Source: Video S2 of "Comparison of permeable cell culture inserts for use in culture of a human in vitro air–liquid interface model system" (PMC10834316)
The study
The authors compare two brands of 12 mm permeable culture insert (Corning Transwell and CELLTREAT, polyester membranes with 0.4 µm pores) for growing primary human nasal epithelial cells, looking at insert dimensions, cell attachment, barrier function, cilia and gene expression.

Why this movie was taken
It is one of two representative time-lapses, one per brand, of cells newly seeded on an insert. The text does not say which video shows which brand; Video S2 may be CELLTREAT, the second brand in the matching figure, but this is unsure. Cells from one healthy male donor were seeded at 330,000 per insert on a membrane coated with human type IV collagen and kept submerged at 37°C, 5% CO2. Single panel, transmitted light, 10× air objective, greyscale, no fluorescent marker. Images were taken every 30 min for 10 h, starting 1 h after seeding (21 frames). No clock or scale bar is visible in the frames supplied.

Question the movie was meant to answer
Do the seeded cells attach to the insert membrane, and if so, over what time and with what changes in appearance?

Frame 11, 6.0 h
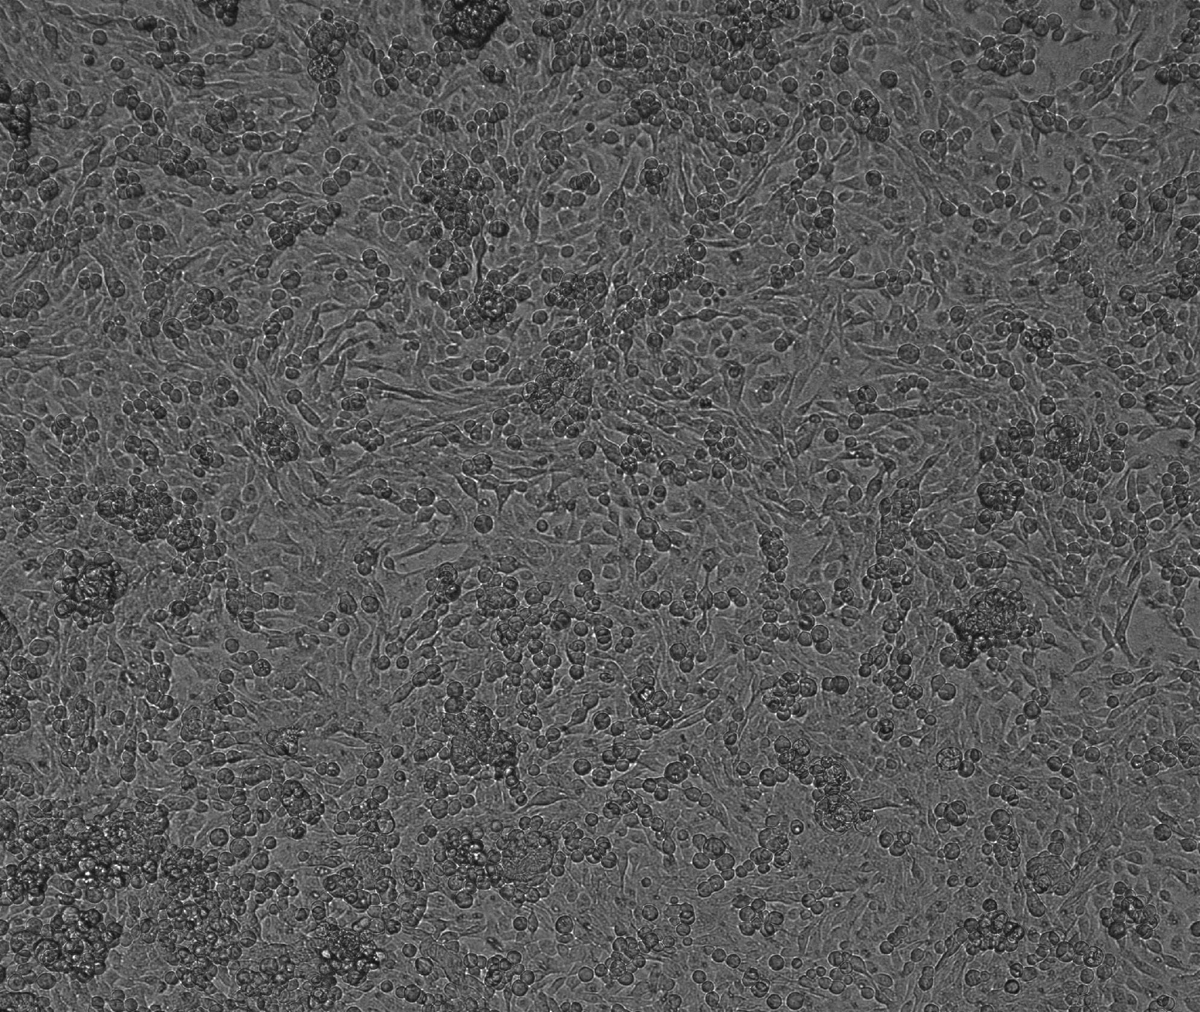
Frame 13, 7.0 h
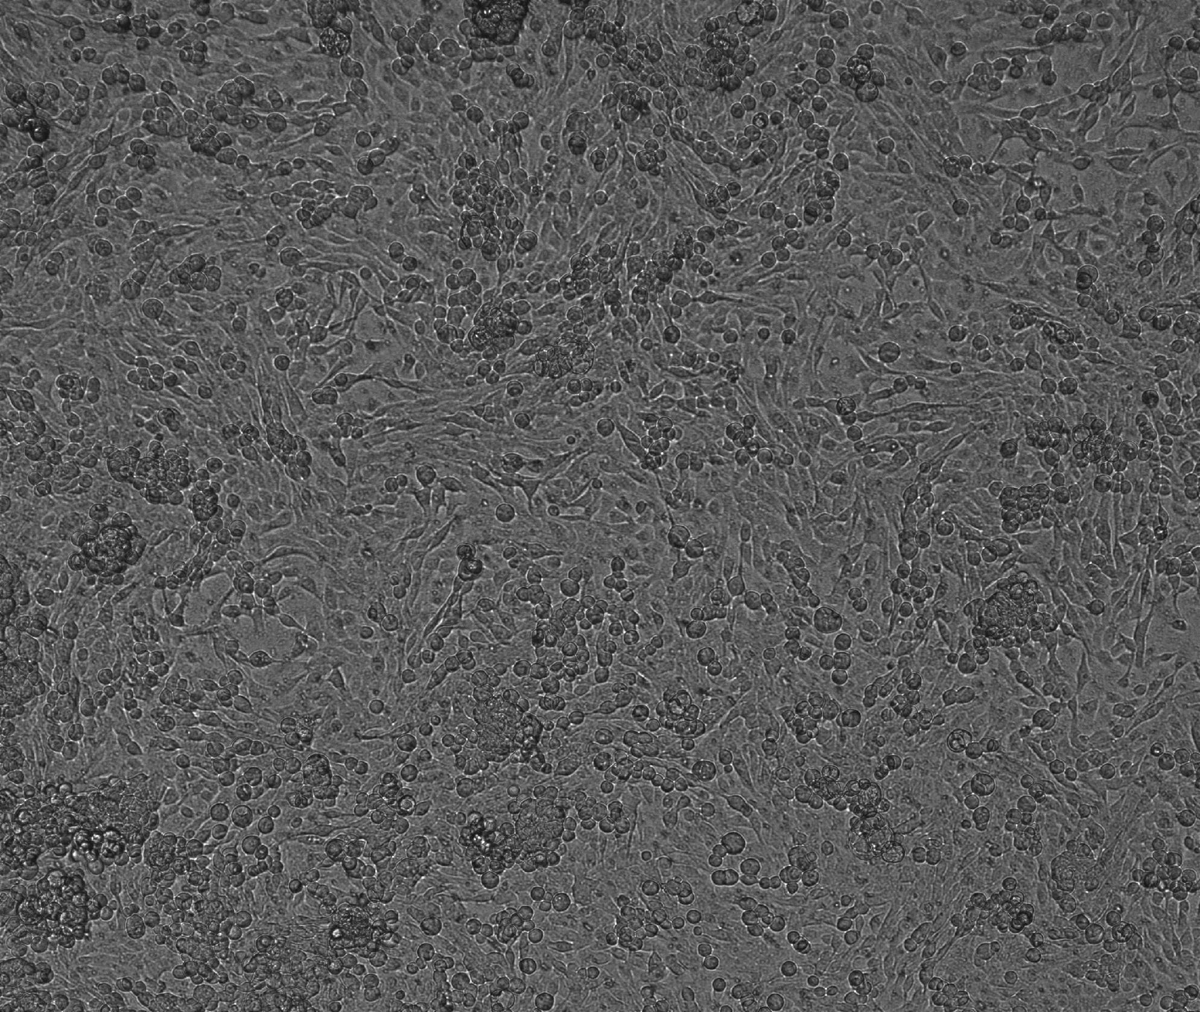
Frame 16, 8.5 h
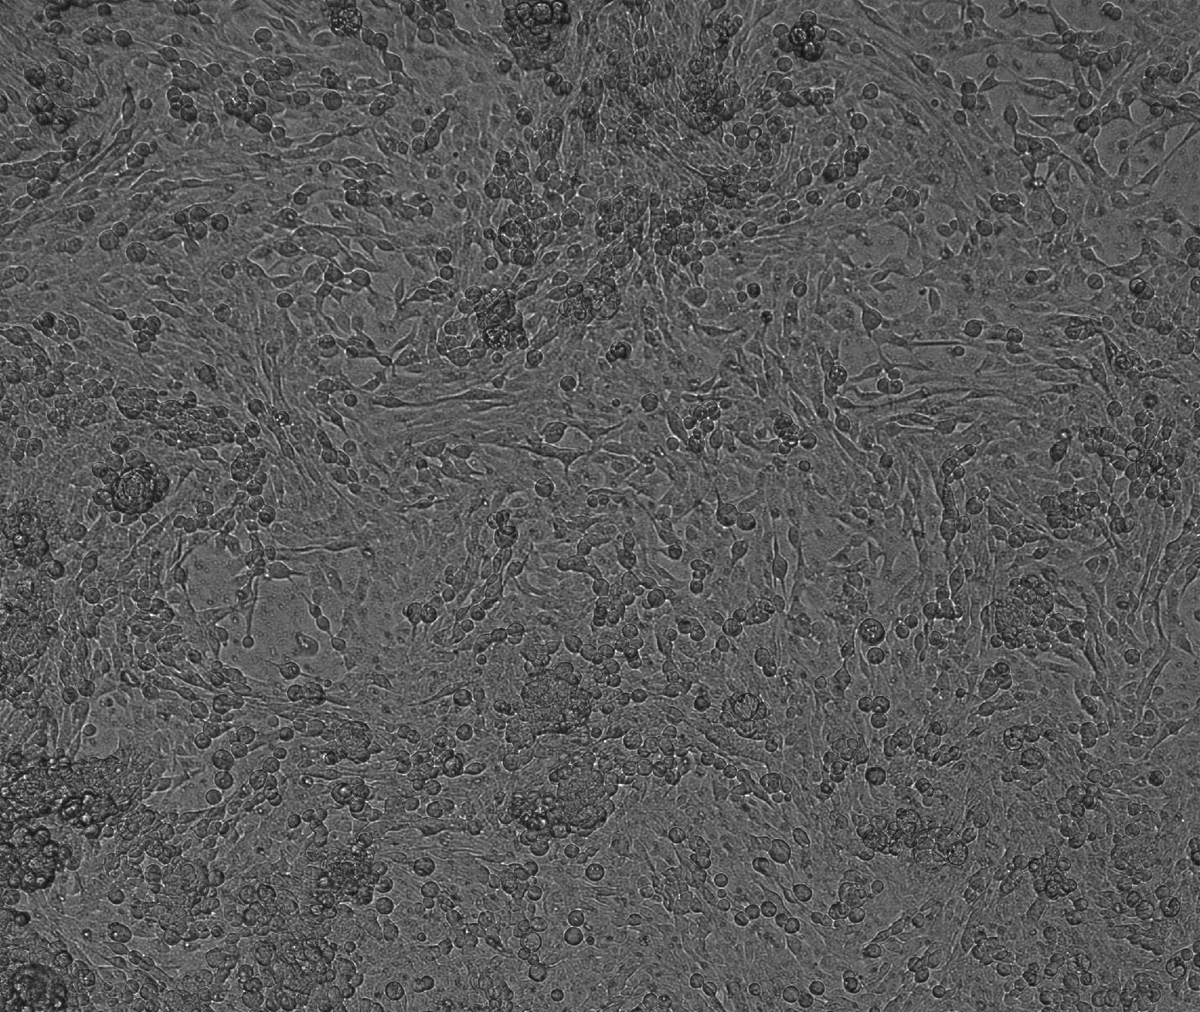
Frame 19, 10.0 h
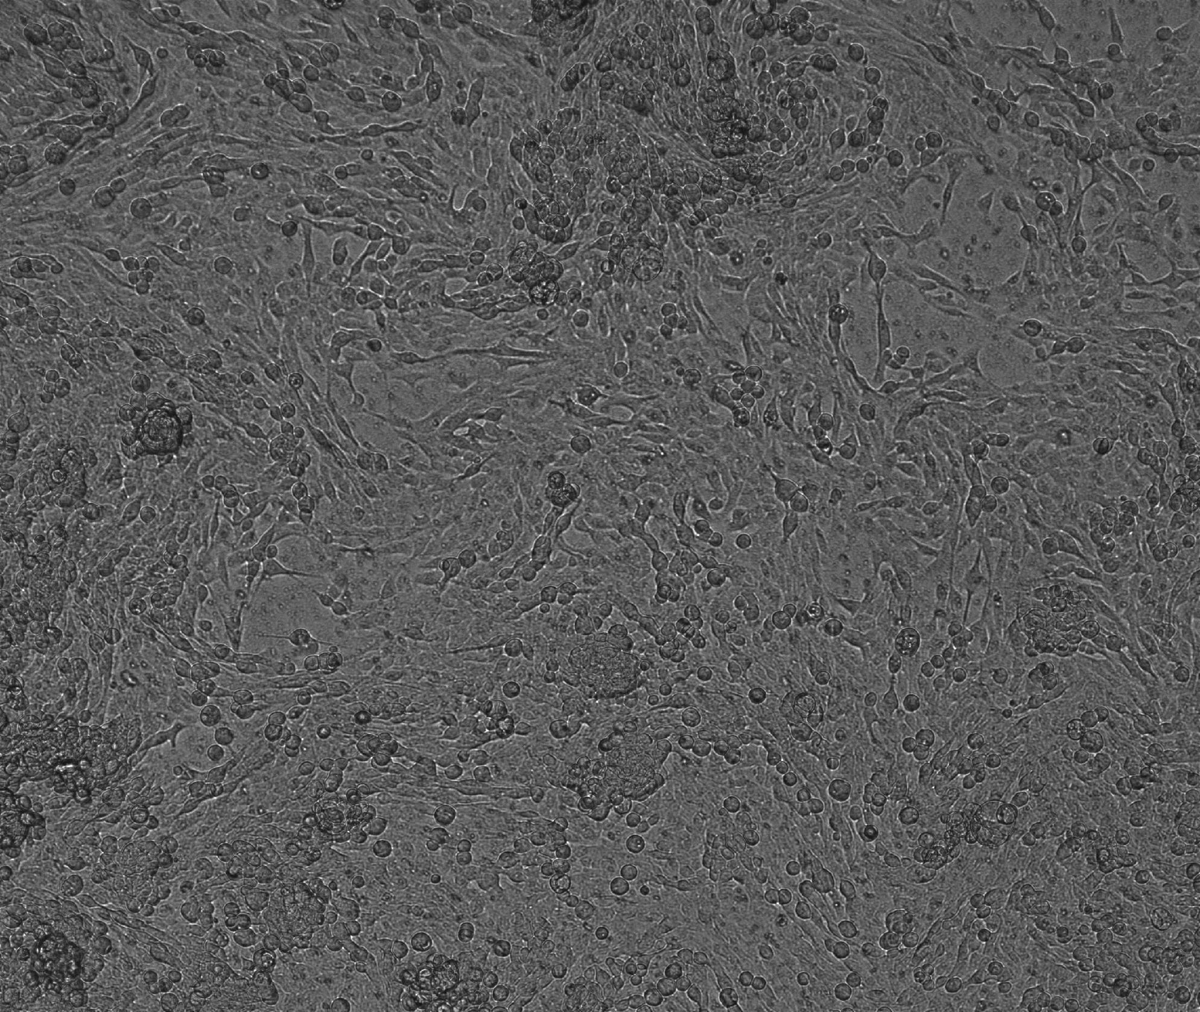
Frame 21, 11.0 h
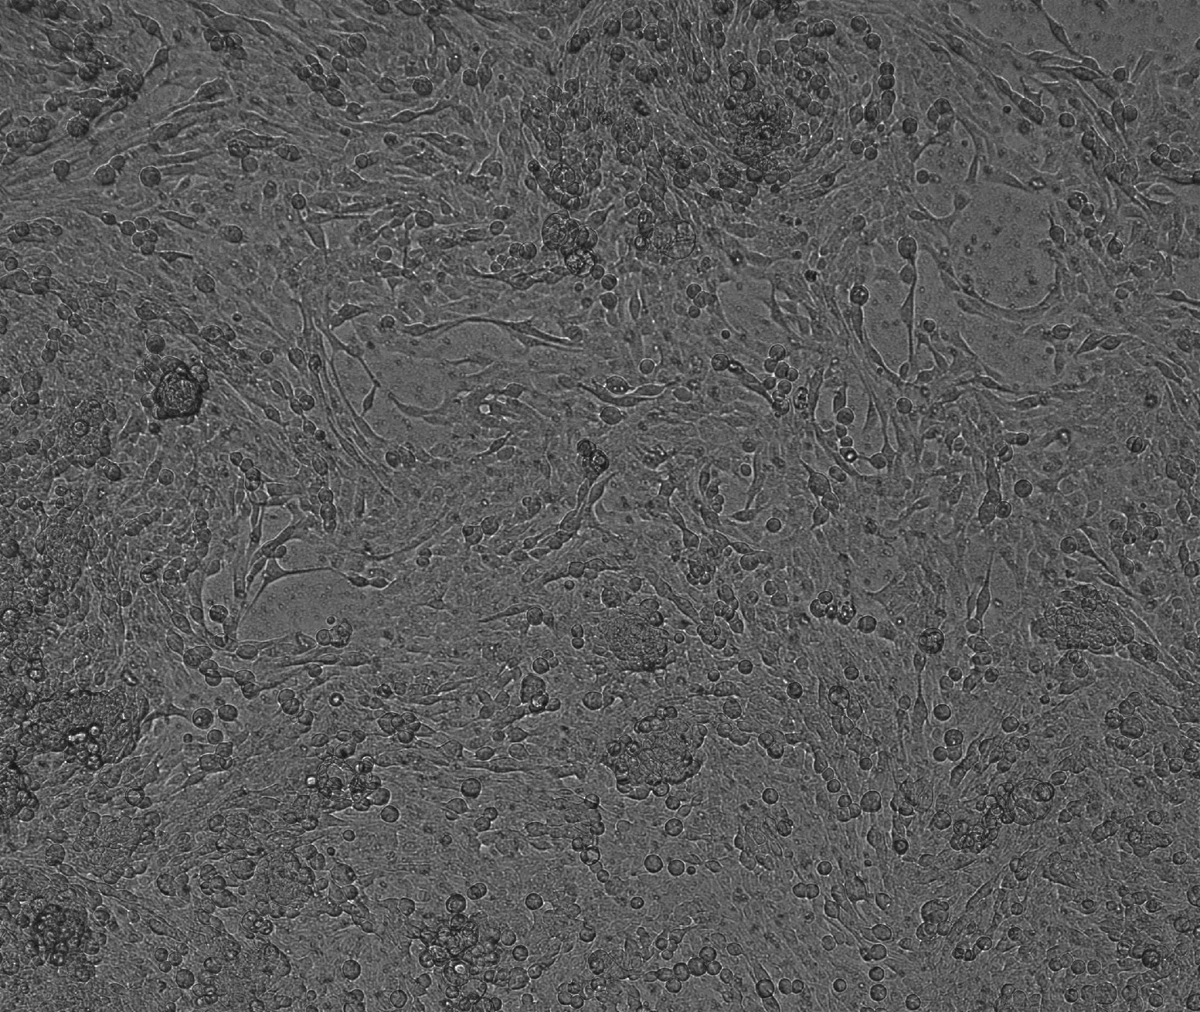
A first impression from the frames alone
A cell stranded in the hole appears to stay still while the layer moves past, then travels once the rim reaches it. Seen: an isolated small cell or body lies in the opening at 8.0, 8.5 and 9.0 h at nearly the same place, while the compact clump and the layer nearby move clearly upward. At 10 h a round cell with thin processes sits at nearly that same place. By 10.5 to 11 h the lower rim has arrived, and round cells at the rim move up and right with it. Inference: if these are the same cell, it is an internal control. An isolated cell does not drift, and transport starts on contact with the layer. That argues against medium flow or sliding and for movement that needs cell-cell coupling. Identity is uncertain across the poorly focused 9.5 h frame.

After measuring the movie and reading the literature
The stationary "cell" is a membrane flaw
The still "cell" in the opening is a fixed mark on the plastic membrane, recognisable from 2 h and still in the same spot at the end, and the cell seen there at 10 h is a different, moving cell that came to lie over it.

What cannot be tested comes first: this movie has no sparse seeding, no contact blocking and no flow tracer, so it cannot say whether movement needs cell coupling. The question here is only whether one object serves as the proposed control. It does not.

The reader proposed that a lone cell in an opening stays put while the layer drifts past, then moves once the layer touches it. At full resolution the story joins three different objects.

The first is the still object, near (305,641) px. It is truly still at 8.0-9.0 h. But a template of it, searched over the whole frame, finds its best match at that same place in 13 of 16 other normally focused frames, from 2.0 h, under cells, to 10.5 and 11.0 h, after the rim has come. It never travels. The three misses are 1.0 and 1.5 h, under a crowd, and 10.0 h, when a cell lies over it. In the two frames focused lower the template also fails, because the mark looks different there; by eye its outline is sharp beside the membrane pores, though matching those two frames to each other is no better than chance for any fixed membrane texture. Seven of 13 other candidate marks stay put equally well. The authors' images of empty inserts show irregular marks of this kind. It is best explained as a flaw in, or debris stuck on, the membrane; which of the two is untested.

The second is the round cell with thin processes seen at 10 h. It can be followed by eye in 8 of 8 frames from 6.5 h. The reader's doubt about identity across 9.5 h was justified: both objects are visible side by side there. It rose about 26 px between 9 and 10 h until it overlay the mark.

The third is the group of round cells on the lower rim, separate since 8 h, which passes to the right of the mark by 11 h.

So the inference fails. A mark fixed to the membrane tells us the stage and membrane did not shift (a check agrees), nothing more. The nearest thing to an isolated cell, the bipolar cell, did move, but it is one cell and its processes may have touched neighbours.

One detail counts against a clean answer. A grey body hugs the flaw at 8-10 h and is not seen at 11 h. It may be a small cell or cell part stuck there, later covered or swept off; cells lie over it at 10.5 h, so this cannot be decided.

All figures were opened; none reports this. Collective movement of airway cells is known (PMC7542457), and this object adds nothing to it. I score it an artefact of joining separate objects.

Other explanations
(a) A small flat or dead cell, or part of one, stuck to the flaw (the grey body), covered or swept off at 10-11 h. For: rigid, bright-edged, present at 10 h, absent at 11 h. Against: round cells lie over it at 10.5 h, so departure was not seen. About 0.25 as an addition to the flaw; pinned to the flaw, it would not test free drift.
(b) The first reader's version: a free cell at rest, then transported on contact. Against: the mark stays and the 10 h cell is another. About 0.03.
(c) Camera or display fixed pattern. Against: the mark changes with focus and is hidden by overlying cells. About 0.03.
(d) Cell coupling versus medium flow or sheet sliding as cause of movement: untested. It would need sparse seeding, contact blocking or flow tracers, none of which exists here. The bipolar cell, mostly surrounded by bare membrane, moved about (+7,-26) px from 9 to 10 h, close to the rim cluster by eye (n = 1), so it does not show that uncoupled cells stay put; its thin processes may touch the rim, so it does not disprove coupling. The mark rules out only stage or membrane shift.

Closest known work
PMC10834316 (source; passages opened): Figure S1 shows membrane marks of a similar kind; it does not identify this object. PMC7542457 (opened, passages; nearest on the biology): differentiated human bronchial cells move in cooperative packs with junctions intact after unjamming; same kind of tissue and collective motion, but confluent layers, no isolated-cell control in the passages read. PMC6131553 (opened, keywords gave no match; abstract from search): long-range movement in keratinocyte sheets without wound edges. PMC8151941 (not opened, abstract only): E-cadherin re-expression raises motility and directionality in collective migration of gastric cancer cells. Left as new: nothing biological, only the identification of this object as a membrane mark.

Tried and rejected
Grid particle-image velocimetry at 30 min intervals failed: 5 to 46 of 525 windows correlated above 0.45 and those near the hole mostly locked on the static membrane, so no layer speed is claimed. Chained templates for the rim cluster and the clump had low r and partly lost them, and the small-round-body track is wrong; those positions come from enlarged frames. My earlier wording that the flaw correlation held to 2.5 h was too cautious by one frame and too broad for the refocused frames: the whole-frame test first succeeds at 2.0 h and fails at 7.5 and 9.5 h. An earlier statement that at least 6 more marks resemble this one is now tested: 7 of 13 candidates pass, 6 do not. Six literature searches found no equivalent.

